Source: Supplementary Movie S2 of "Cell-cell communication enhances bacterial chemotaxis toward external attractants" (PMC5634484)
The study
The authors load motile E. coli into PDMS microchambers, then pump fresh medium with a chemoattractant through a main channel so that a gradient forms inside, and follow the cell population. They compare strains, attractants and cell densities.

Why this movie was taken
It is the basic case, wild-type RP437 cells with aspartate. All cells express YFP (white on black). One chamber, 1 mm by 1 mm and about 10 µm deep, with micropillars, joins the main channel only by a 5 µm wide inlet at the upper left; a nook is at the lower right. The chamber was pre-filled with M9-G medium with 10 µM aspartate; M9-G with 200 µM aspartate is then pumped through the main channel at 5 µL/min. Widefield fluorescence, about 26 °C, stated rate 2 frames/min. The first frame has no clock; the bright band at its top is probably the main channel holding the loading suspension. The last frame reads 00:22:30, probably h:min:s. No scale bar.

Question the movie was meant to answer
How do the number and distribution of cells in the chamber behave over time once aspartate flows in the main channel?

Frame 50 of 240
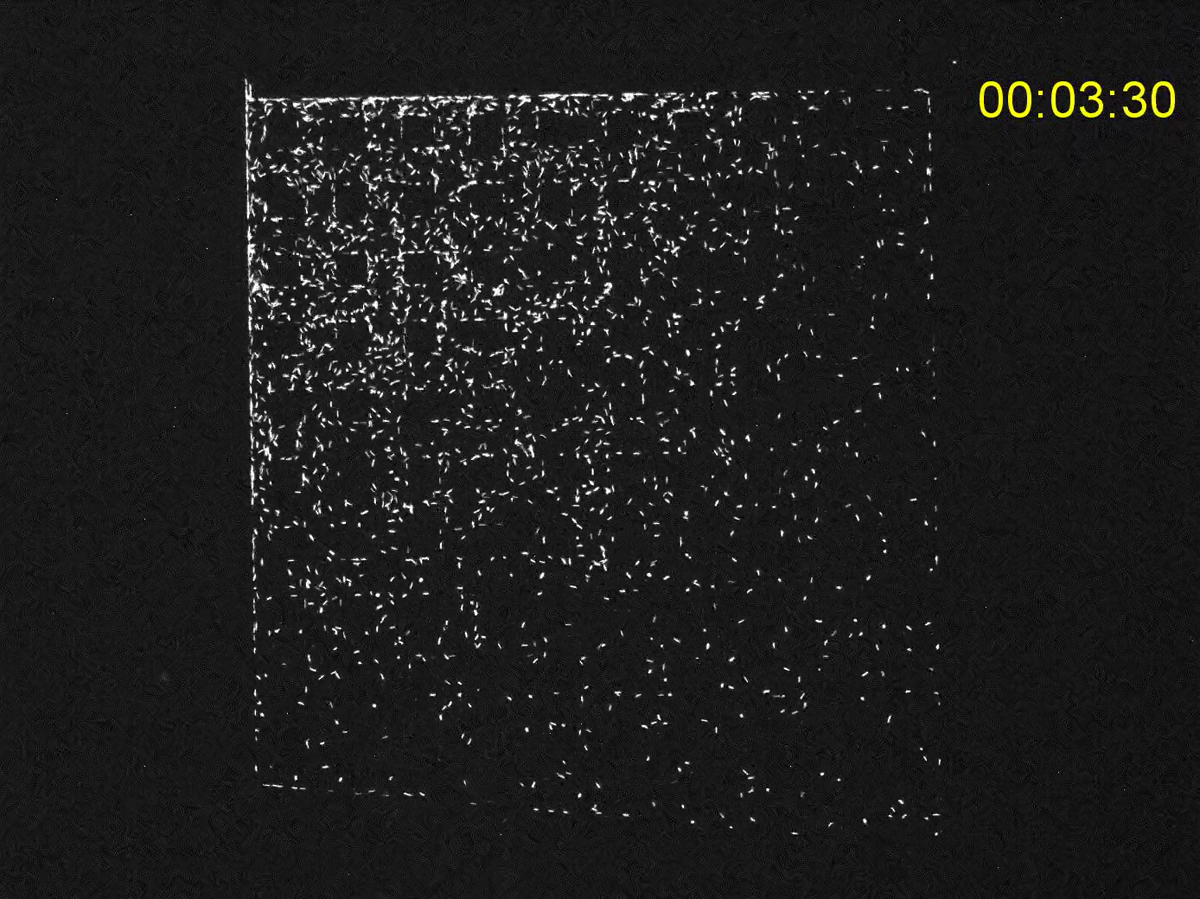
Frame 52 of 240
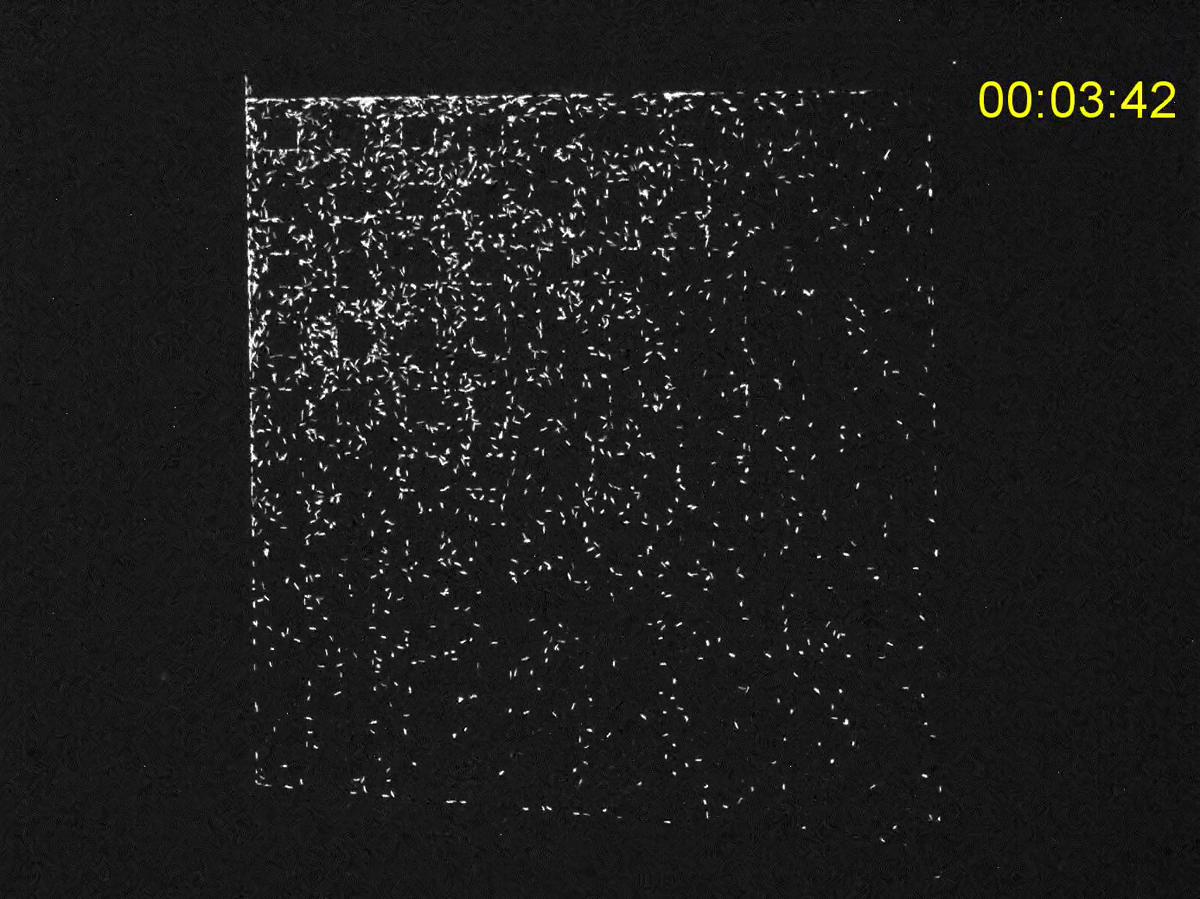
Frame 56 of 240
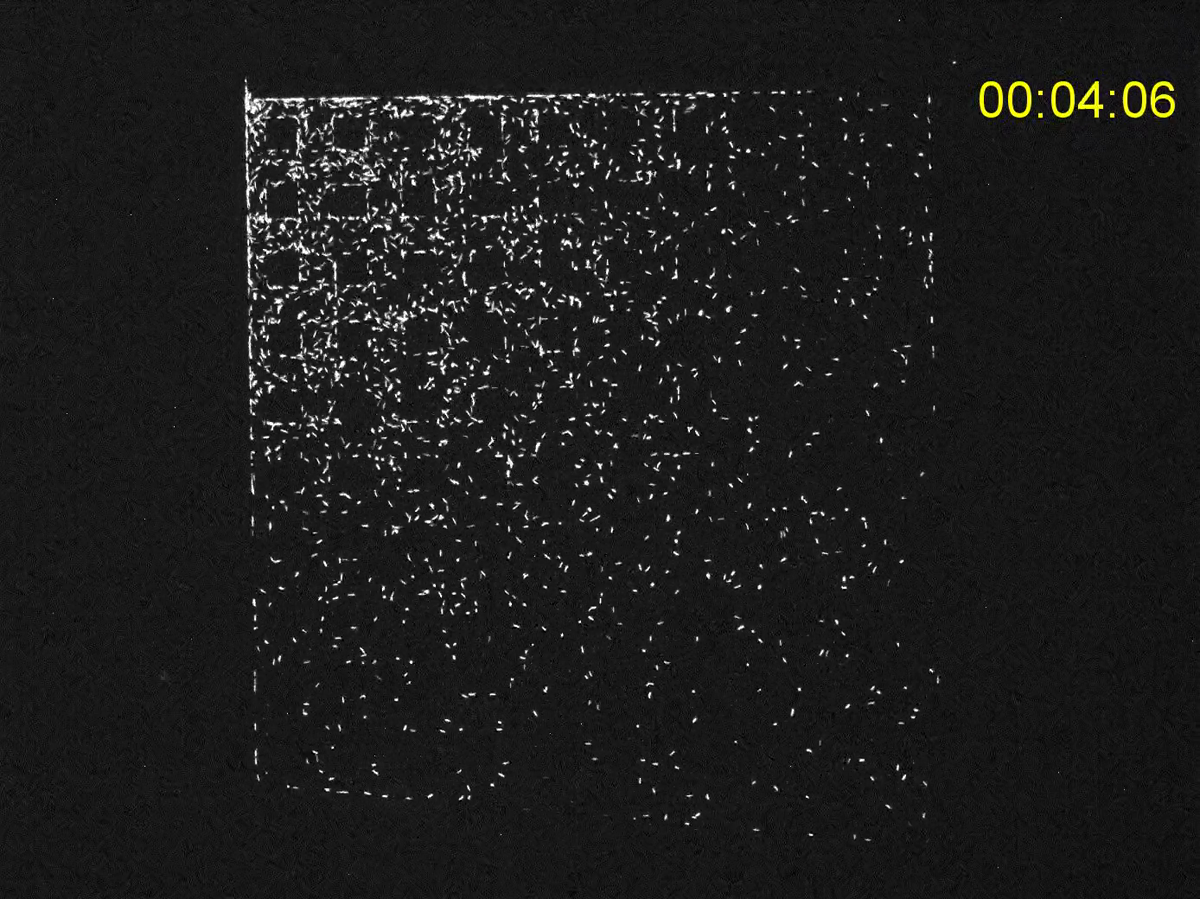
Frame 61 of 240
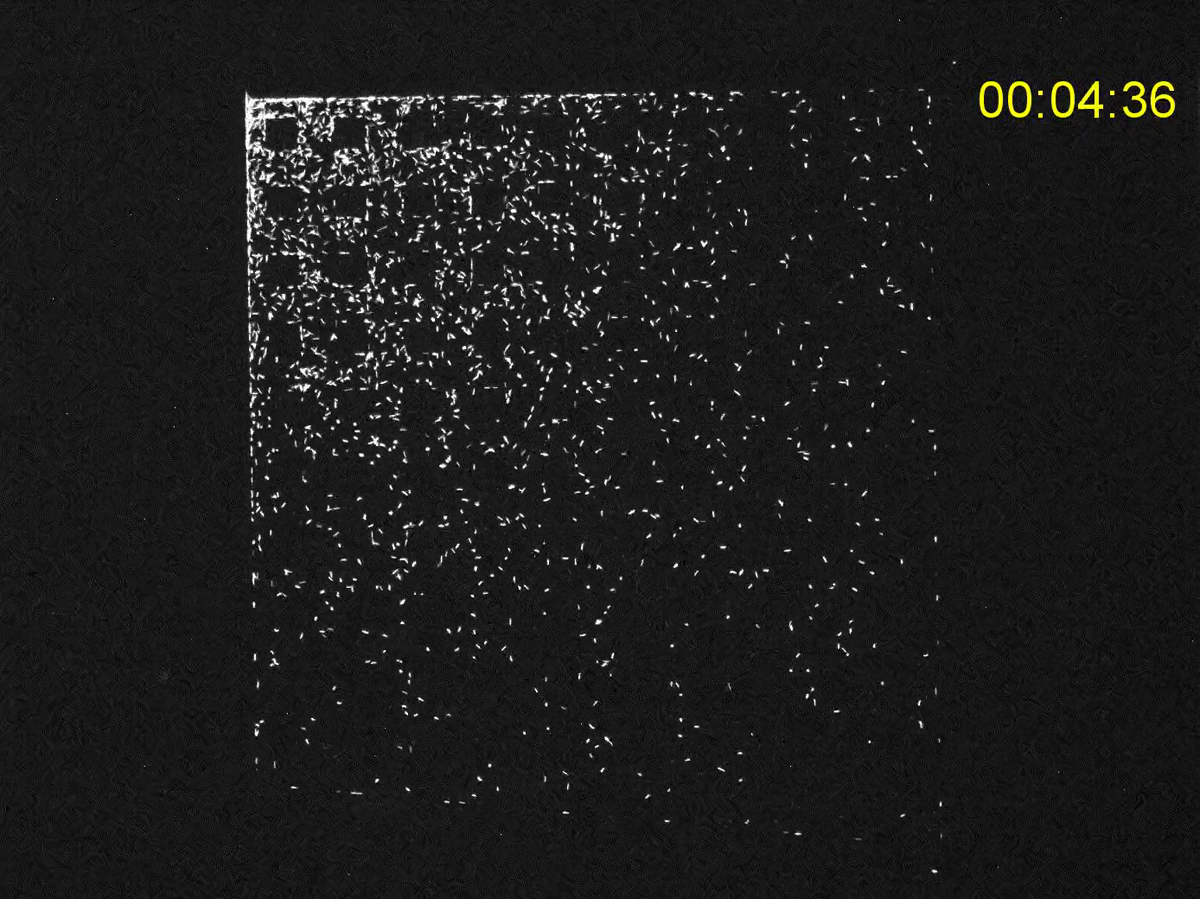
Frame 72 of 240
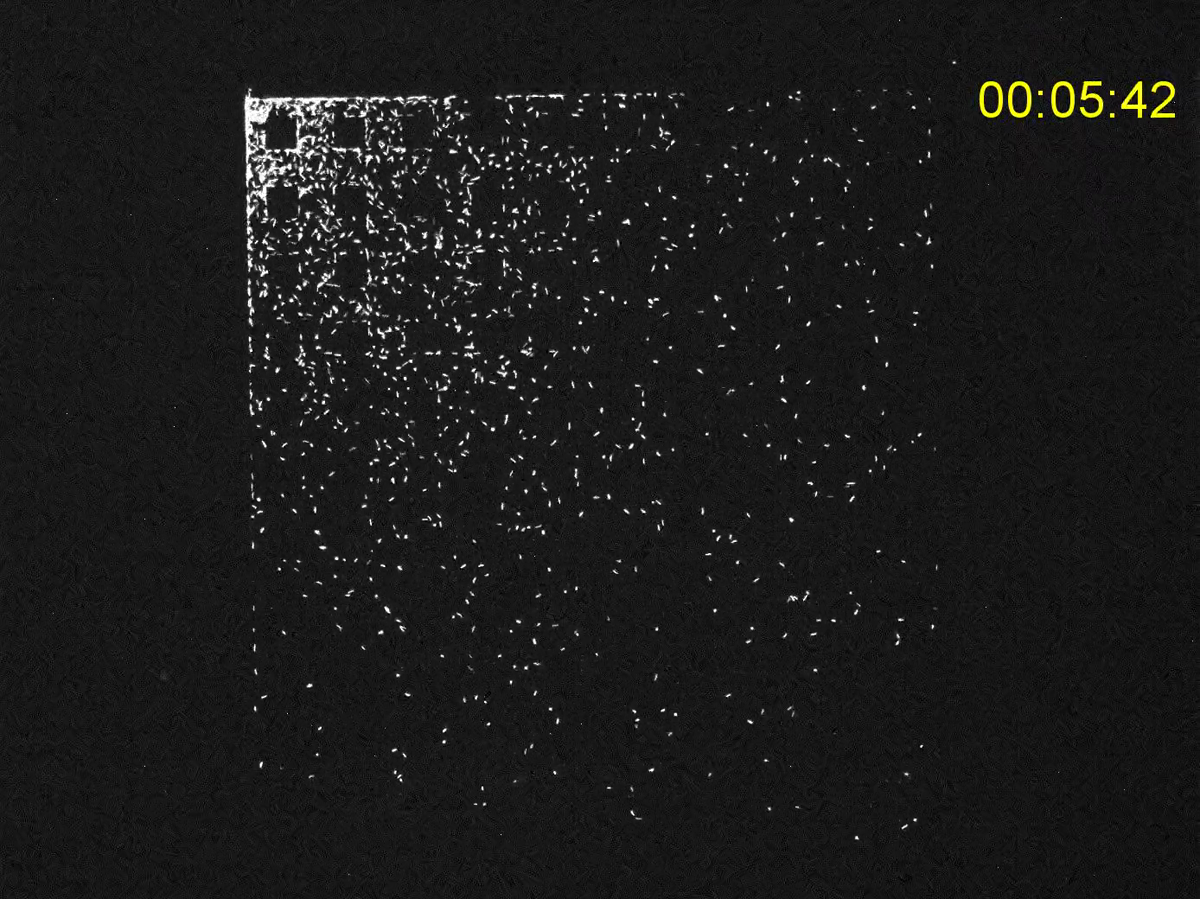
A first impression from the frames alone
The drain looks like a single exponential on top of a residue that stays, suggesting two cell classes. The notes give about 1830, 1200, 780, 450, 330 and 290 cells at 3:30, 5:42, 7:30, 10:30, 13:30 and 16:30 (the 13:30 value comes from the stated loss rate), and about 260 at the end. With the final 260 subtracted, the excess is about 1570, 940, 520, 190, 70 and 30. Its per-cell loss rate is about 0.23/min at first, then about 0.33/min in three successive intervals from 5:42 to 13:30, and about 0.28/min in the last, noisiest one. The notes read the slowing exit as a weakening gradient or falling supply. The subtraction suggests instead that each remaining responder leaves at a nearly constant rate while their number falls more than tenfold, and that the rest are a separate class leaking roughly ten times more slowly. A constant per-cell rate also argues against a jammed inlet and against a density-dependent signal setting the pace of the drain. Caveats: the baseline is chosen from the same data, and counts in the packed corner are minimum values.

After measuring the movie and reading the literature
Leftover bacteria include non-swimmers, not a proven class
After a food signal drew about nine in ten bacteria out of one chamber, roughly 55 of the 250 left behind barely moved, but counts and positions could not show whether the other 195 were a different kind of cell or simply felt a fading pull.

What failed comes first. The count curve cannot show two kinds of cell. One population whose exit rate falls fits it as well as two populations. A spatial drift-diffusion test, which the two-class claim needed, also failed to separate them: fit error 0.710 for two swimming pools, 0.733 for one pool under a fading pull. And the paper's plots show that the remaining fraction is not fixed: by eye 9%, 10-12% and 30-45% as starting density falls, and near 47% in aspartate after glycine. The first finding named a density-dependent residue as its own refutation. Sparse chambers may carry proportionally more passengers, which I could not test.

What is seen. In this one movie the chamber goes from about 2600 cells to about 250 in 22.5 min. From about 4.5 min an exponential above a remainder describes the curve, 0.29-0.38/min, when fitted to the last frame. The constant rate is not secure: it climbs for six to seven minutes, wanders between 0.25 and 0.39, and falls late unless the baseline is the final count. Fits stopped at frame 150 scatter widely.

The remainder is mixed. About 55 of 250 final spots barely move between frames. Their number holds at 46-56 from frame 105 to 228 while the rest leave, and they form an arc set back from the inlet. Barely moving cells are also common in the S1 chamber without aspartate, 135-149 above chance of 414-461 spots, and scarcer with aspartate. I infer that they are non-swimmers carried in during loading; nobody tracked them entering.

The other roughly 195 swim. In the bottom third their number settles near 40 by nine minutes while the inlet quarter still drops from 424 to 62. I first took this as evidence for non-responders, but a fading pull reproduces most of it. A constant pull on one population does worse, so something must differ, between cells or over time. Swimming leftovers remain denser near the inlet, so they are not all blind to it.

The finding's argument against a density-dependent signal is not supported: the paper's density series shows faster exit at high density, and its one-rule simulation also slows after a fast start.

The plateau is plotted in Figs 2b, 3 and 4a but not fitted or explained in what I read. Clonal variation in chemotaxis, in this same strain, is known (PMC6478840). What is new is small: a count and a map of the barely moving part of the remainder, from one chamber. Refreshing the gradient after the plateau, or re-testing the leftovers, would decide the rest.

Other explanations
1. One pool, fading pull (gradient flattening, adaptation or less signal), about 0.4: ties in counts and space; tracer gradient flattens over tens of minutes. Against: needs a pull that falls by about 10 min, sooner than the tracer gradient flattens.
2. Fixed intrinsic class of non-responding swimmers, about 0.25: ties as above; late loss resembles the non-chemotactic control at about 0.01/min (by eye). Against: the residual fraction is not fixed. By eye at 40 min it is about 9% (2500-5000 cells), 10-12% (400-700), 30-45% (30-60); about 47% for wild type in aspartate after glycine (S4a) and 4% for luxS/lsrB mutants, a different parent strain. Swimming leftovers are also denser near the inlet (15-17 v 2-6 per tile).
3. Continuous spread of response, about 0.2: constant plus slowly falling excess rate is as good from frame 80; not separable here.
4. Density-dependent signal (paper): Fig 4a supports faster exit at high density; the count curve does not exclude it. Sparse chambers could hold proportionally more passengers, untested.
5. Jammed inlet: may shape the first 6-7 min; not tested separately.
6. Overlap, bleaching, clipping: bias early counts by up to about 40%, but the plateau is in every metric.

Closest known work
Nearest opened: PMC6478840 (passages), T-maze with RP437: clonal cells vary strongly in chemotactic sensitivity. Same strain and idea; differs in measuring sorting at junctions, as a distribution. PMC5199129 (passages): clonal E. coli differ in swimming phenotype and gradient climbing; individuals measured. PMC5634484 (source, opened): the same plateau, unanalysed. PMC5988668 and PMC8268644: seen in search results only, not opened. What is left as new: only the count and position of barely moving cells in the S2 remainder, about 55 of 250.

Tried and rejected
Plain exponential, power law, stretched exponential without floor and quadratic density loss fit poorly; Gompertz nearly matches two pools from frame 80 for area and intensity. My own first argument, that a steady far count excludes a single pool, was withdrawn after a check. Spot length as a class marker dropped: isolated far spots shorten 8.7 to 6.8 px by frame 90, but blur, overlap and bleaching are mixed in. Whole-residue immobility rejected (about 22%). Long-lag tracking impossible because cells mix between frames.

